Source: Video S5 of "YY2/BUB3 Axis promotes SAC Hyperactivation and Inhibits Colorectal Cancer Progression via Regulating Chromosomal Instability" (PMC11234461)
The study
The authors raise or remove YY2 in HCT116 cells, a near-diploid human colorectal cancer line, and examine mitosis, the spindle assembly checkpoint, chromosomal instability and cell survival.

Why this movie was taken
It shows HCT116 cells transfected to overexpress YY2 and treated with reversine (0.2 µM), an inhibitor of the spindle assembly checkpoint. Nuclei were stained live with Hoechst 33342 and imaged by inverted fluorescence microscopy at 37 °C. The single panel is shown in green, presumably a display colour for the Hoechst signal; the paper does not say. The printed clock runs from 00:00 to 02:00 over 13 frames, probably hours:minutes, so about 10 min per frame, although the methods state one image every 5 min for 6 h. Playback is one frame per 200 ms. There is no scale bar in the frames shown.

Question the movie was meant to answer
How does mitosis proceed, and how long does it take from nuclear envelope breakdown to anaphase, in YY2-overexpressing cells given reversine?

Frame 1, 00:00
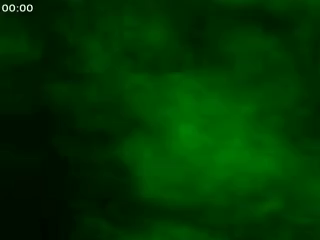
The cell at the centre has most likely not yet entered mitosis: its Hoechst-stained DNA fills one broad, unevenly stained area with a few brighter patches, and no rods or compact plate stand out. That fits decondensed chromatin in an intact interphase nucleus, perhaps late G2 or early prophase, but the blur could hide early condensation, and Hoechst does not mark the envelope. Weaker signal around it probably comes from neighbouring or out-of-focus nuclei.

In a normal human cell, chromosomes condense, the envelope breaks down, and spindle microtubules capture the kinetochores. Each unattached kinetochore recruits the kinase MPS1, which promotes assembly of a complex of MAD2, BUBR1, BUB3 and CDC20. This complex holds back the anaphase-promoting complex, so securin and cyclin B persist and cohesin keeps sister chromatids joined. Once every kinetochore is attached, the brake lifts, separase cuts cohesin and anaphase begins.

Reversine inhibits MPS1, and in other cells this shortens mitosis and lets chromosomes separate before they are all aligned. The experiment asks how long this YY2-overexpressing cell takes from envelope breakdown to anaphase when its checkpoint is weakened. If excess YY2 alters mitosis through that checkpoint, reversine should counteract the change, though a verdict needs comparison with untreated YY2-overexpressing and control cells.

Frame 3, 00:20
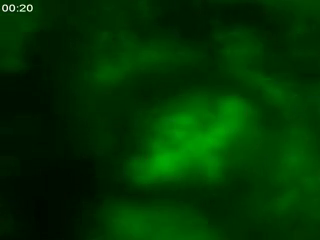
The cell has entered mitosis and is gathering its chromosomes toward a plate. By 00:10 its diffuse chromatin had become two brighter, compact masses around a dim centre, joined faintly on one side. By 00:20 they form one irregular oblique band with arms and patches off its axis. This rejoining argues against anaphase at 00:10; a prometaphase arrangement around the young spindle is more likely, though focus also changed.

CDK1–cyclin B probably drove the change, activating condensins and disassembling the lamina. Envelope breakdown, though not visible, therefore probably fell between 00:00 and 00:10. Microtubules and kinetochore motors such as CENP-E would then move chromosomes toward the equator.

The off-axis DNA suggests incomplete alignment. Since MPS1 also supports attachment correction, reversine could contribute, but ordinary prometaphase looks similar. No sister separation is visible by 00:20, so the weakened checkpoint has not caused immediate exit.

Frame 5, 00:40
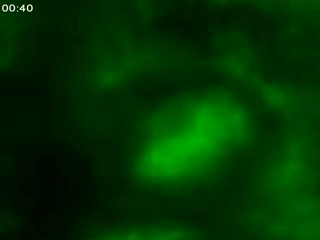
The cell is still aligning its chromosomes and has gathered most of them into a compact, plate-like mass, consistent with late prometaphase or early metaphase. At 00:30 the off-axis patches have largely merged into a wedge, broader at one end with a short spur. By 00:40 the DNA is a thicker oblique band along the same axis, with fainter signal beside it. Opposing pulls on sister kinetochores, with polar ejection forces on the arms, probably centre the chromosomes. Blur could hide a few misaligned ones, or make a tilted plate look thick.

No two sister masses have parted, so cohesin probably still holds. If the envelope broke down before 00:10, this cell has spent at least 30 minutes in mitosis. Strong MPS1 inhibition in other human cells often brings exit within about 20 minutes, so this low reversine dose probably leaves some checkpoint activity, or anaphase is delayed by another route.

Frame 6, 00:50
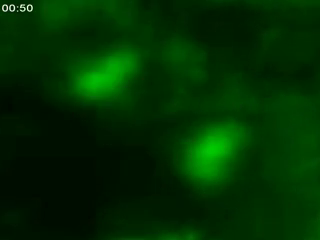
The cell has passed through anaphase onset and moved its sister chromatids well apart. The single plate of 00:40 has given way by 00:50 to two compact masses of similar size, separated across the old plate; one lies parallel to it, the other about 20° off. That geometry favours sister sets over a neighbouring nucleus coming into focus. Their centres already lie farther apart than the plate was long, so this is probably late anaphase.

Underneath, APC/C-CDC20 has presumably had securin and cyclin B degraded, freeing separase to cut cohesin. Shortening kinetochore fibres would draw the sisters poleward, while sliding midzone microtubules lengthen the spindle. One mass lies much farther from the old plate, perhaps through cell or stage drift.

No lagging chromosome or bridge is visible, though blur could hide a thin one. With envelope breakdown inferred at 00:00–00:10, breakdown to anaphase took about 30–50 minutes; this cell alone cannot say how far YY2 or reversine set that time.

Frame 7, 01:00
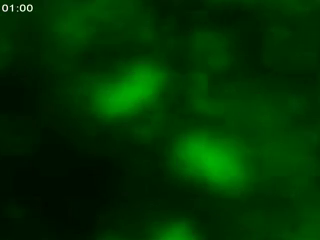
The daughter chromosome sets have stopped separating and are probably in telophase. Their centres have drawn about a fifth closer since 00:50, and the two are no longer roughly parallel: one keeps the old plate's orientation, while its sister has swung through about 80° and now lies some 60° to it. Spindle elongation has therefore probably ended by 00:50 or shortly after. The swing suggests that the daughters can now turn independently, as the furrow closes and they respread. In the paper's companion movie of a control cell, the sister sets also lose their parallel alignment within 5 minutes of wide separation, so reversine need not be the cause. Tilt could contribute, and Hoechst shows no membrane.

With cyclin B lost, phosphatases such as PP2A-B55 would be reversing CDK1 phosphorylation, letting envelopes reform and chromatin loosen. Both sets are slightly dimmer and more even, compatible with early decondensation, but focus or bleaching could do the same.

No clear bridge joins them. A faint patch between them is no brighter than out-of-focus neighbours, so it cannot be called a lagging chromosome. The earlier timing estimate of 30–50 minutes stands.

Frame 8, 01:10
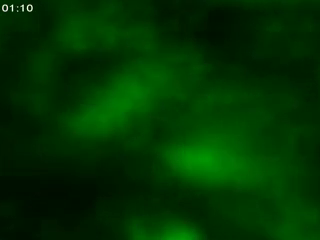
The two daughters are probably in late telophase, rebuilding interphase nuclei as their chromatin loosens. Both DNA masses have become dimmer and longer with softer edges, most clearly the one that kept the old plate's orientation. A neighbour at the edge of the field stays about as bright, which makes the bleaching considered at 01:00 a poor explanation. Focus remains a rival: the sisters dim unequally and the background nuclei also change, so the daughters may be settling at different heights.

The spacing between the sets is almost unchanged, supporting an end to spindle elongation. The other daughter has turned back by roughly 20°, leaving the two about 40° apart and again suggesting independent movement, though its loosening outline makes the axis less certain.

In other human cells, PP1–Repo-Man dephosphorylates histone H3 and Aurora B leaves chromatin at this stage, while BAF and ESCRT-III help form one sealed envelope; nuclear import then swells the nucleus. No bridge or separate micronucleus is visible, but this blur could hide small ones.

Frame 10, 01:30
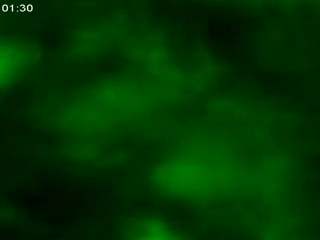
The daughters are probably passing into early G1, their chromatin spreading out inside reformed nuclei. Each DNA mass has become broader and dimmer, and by 01:30 the daughter that kept the old plate's orientation barely stands out from its neighbours. The same DNA spread over a larger area would give less Hoechst signal at each point, although defocus as the daughters flatten would look similar. Their spacing has hardly changed, so the spreading is not renewed separation.

In other human cells, importin-driven import, including lamins, expands the nucleus at this stage as mitotic chromosome compaction is lost.

A bright neighbour enters at the field's edge by 01:20 and is somewhat dimmer by 01:30, so it says little about staining; another at the lower edge holds its brightness, which argues against wholesale loss of stain. A faint patch beside the dimmer daughter could be nuclear margin, another nucleus or a micronucleus. Missegregation under reversine therefore remains unresolved.

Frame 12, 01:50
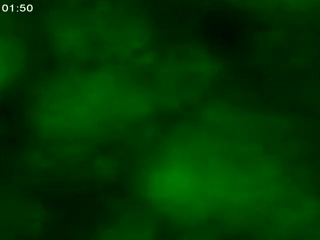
The daughters probably continue into early G1, with chromatin still loosening as their nuclei expand. The dimmer daughter changes from an oblique streak at 01:30 to a broader, more even patch by 01:50, as expected of a nucleus swelling by import. Its sister widens too, but keeps one brighter region near the edge facing the division site. That could be chromatin still compact, a thicker part of the nucleus or overlap with another nucleus. After holding steady until 01:30, the distance between their centres grows by roughly 15–25%, so the daughters are probably moving apart as they respread; companion movies of control and YY2-overexpressing cells show the same late parting. Blurred margins make the amount uncertain.

Two bright neighbours also fade or leave the field, which weakens the 01:30 argument against stain loss and makes focus drift or cell movement harder to exclude.

A small faint spot stands beside the dimmer daughter at 01:50, but it cannot be followed reliably from 01:30, so a micronucleus remains possible, not shown. Neither daughter recondenses its chromatin or shows obvious fragmentation; later survival is untested here.

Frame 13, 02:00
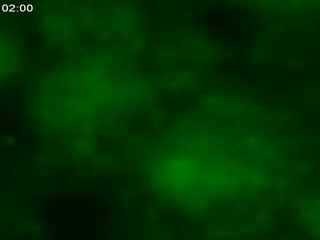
The daughters changed little and probably remain in early G1. Both chromatin masses stay broad and soft-edged, with no sign of recondensing, rejoining or breaking up. Both shift slightly the same way as a neighbouring nucleus, so this is probably field drift rather than crawling. The brighter daughter keeps its intense region near the side facing its sister; that persistence makes it more than a one-frame fluctuation, but overlap with another nucleus still fits as well as locally denser chromatin.

A faint spot again lies beside the dimmer daughter, now closer to it. It has moved more than the shared drift, so it may be a different object, and a micronucleus is still unproven.

This cell therefore completed chromosome separation under reversine, about 30–50 minutes after inferred envelope breakdown. In the paper's companion movies, a control cell took about 35–45 minutes and a YY2-overexpressing cell without reversine about 75–85, judged the same way. This cell thus kept near-control timing, as expected if MPS1 inhibition offsets a YY2-driven delay. With one cell each, ordinary cell-to-cell variation, or weak YY2 expression in this cell, fits too.

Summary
The spindle assembly checkpoint couples chromosome attachment to chromosome separation. Unattached kinetochores use MPS1 to keep APC/C-CDC20 inhibited; once it is active, securin and cyclin B are destroyed, separase cuts cohesin, and the cell leaves mitosis. Reversine weakens MPS1. Only DNA was imaged here, so these molecular steps are inferred.

The cell began with diffuse chromatin (00:00), which had condensed into two joined masses by 00:10; the nuclear envelope probably broke down between these frames. The chromosomes gathered into an irregular band by 00:20 and a compact, plate-like mass by 00:40. By 00:50 the sister sets were already well apart. At 01:00 they had stopped separating and one had turned, suggesting telophase. From 01:10 to 01:50 both masses broadened and dimmed, probably as nuclei reformed and chromatin loosened, though defocus may contribute. After 01:30 the daughters moved somewhat farther apart. By 02:00 they were probably in early G1, with no recondensation or obvious fragmentation.

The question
Partly answered. This cell aligned most of its chromosomes and separated them into two sets of similar size. Frames 00:00 and 00:10 bracket the inferred envelope breakdown, and 00:40 and 00:50 bracket anaphase onset, giving about 30–50 minutes. Breakdown is inferred from condensation, since no envelope marker was used. The clocks of the companion control and YY2 movies advance in 5-minute steps, as the methods state, so this movie probably shows every second time point and its clock can be taken as hours:minutes.

In those companion movies, a control cell took about 35–45 minutes and a YY2-overexpressing cell without reversine about 75–85. The reversine-treated cell lies in the control range, as expected if YY2 lengthens mitosis through the checkpoint and MPS1 inhibition removes that delay. It is not the very fast exit of HCT116-derived cells with strongly inhibited MPS1, which all began furrowing within 20 minutes of envelope breakdown (PMC2858645). One cell per condition cannot establish an effect. Blur also prevents judging whether every chromosome was aligned before anaphase or segregated correctly.

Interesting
1. At 00:10 two chromosome masses surround a dim centre, then merge. In other human cells, early prometaphase chromosomes form a rosette that helps load them onto the young spindle (PMC5832872). The companion control and YY2 cells show a similar open ring at 00:05, so confidence is moderate and neither YY2 nor reversine need explain it. Confocal stacks every minute with labelled tubulin and kinetochores would test it.

2. Between 00:50 and 01:00 the sister sets drew about a fifth closer and one swung to lie some 60° to the other. The daughters may turn as the furrow closes and they readhere. The sister sets of the companion control cell also lose their parallel alignment, so this is probably ordinary mitotic exit. The changed orientation is fairly clear; its cause is not, because tilt is possible. Membrane and tubulin markers in 3D would distinguish rotation from tilt.

3. The daughters look unequal late on: one keeps a bright region (01:30–02:00), while a faint spot appears beside the other (01:50–02:00). This could reflect uneven decondensation, or a micronucleus from missegregation. Confidence is low, as overlapping nuclei fit too. H2B and lamin imaging in 3D, with centromere counts in each daughter, would test both.

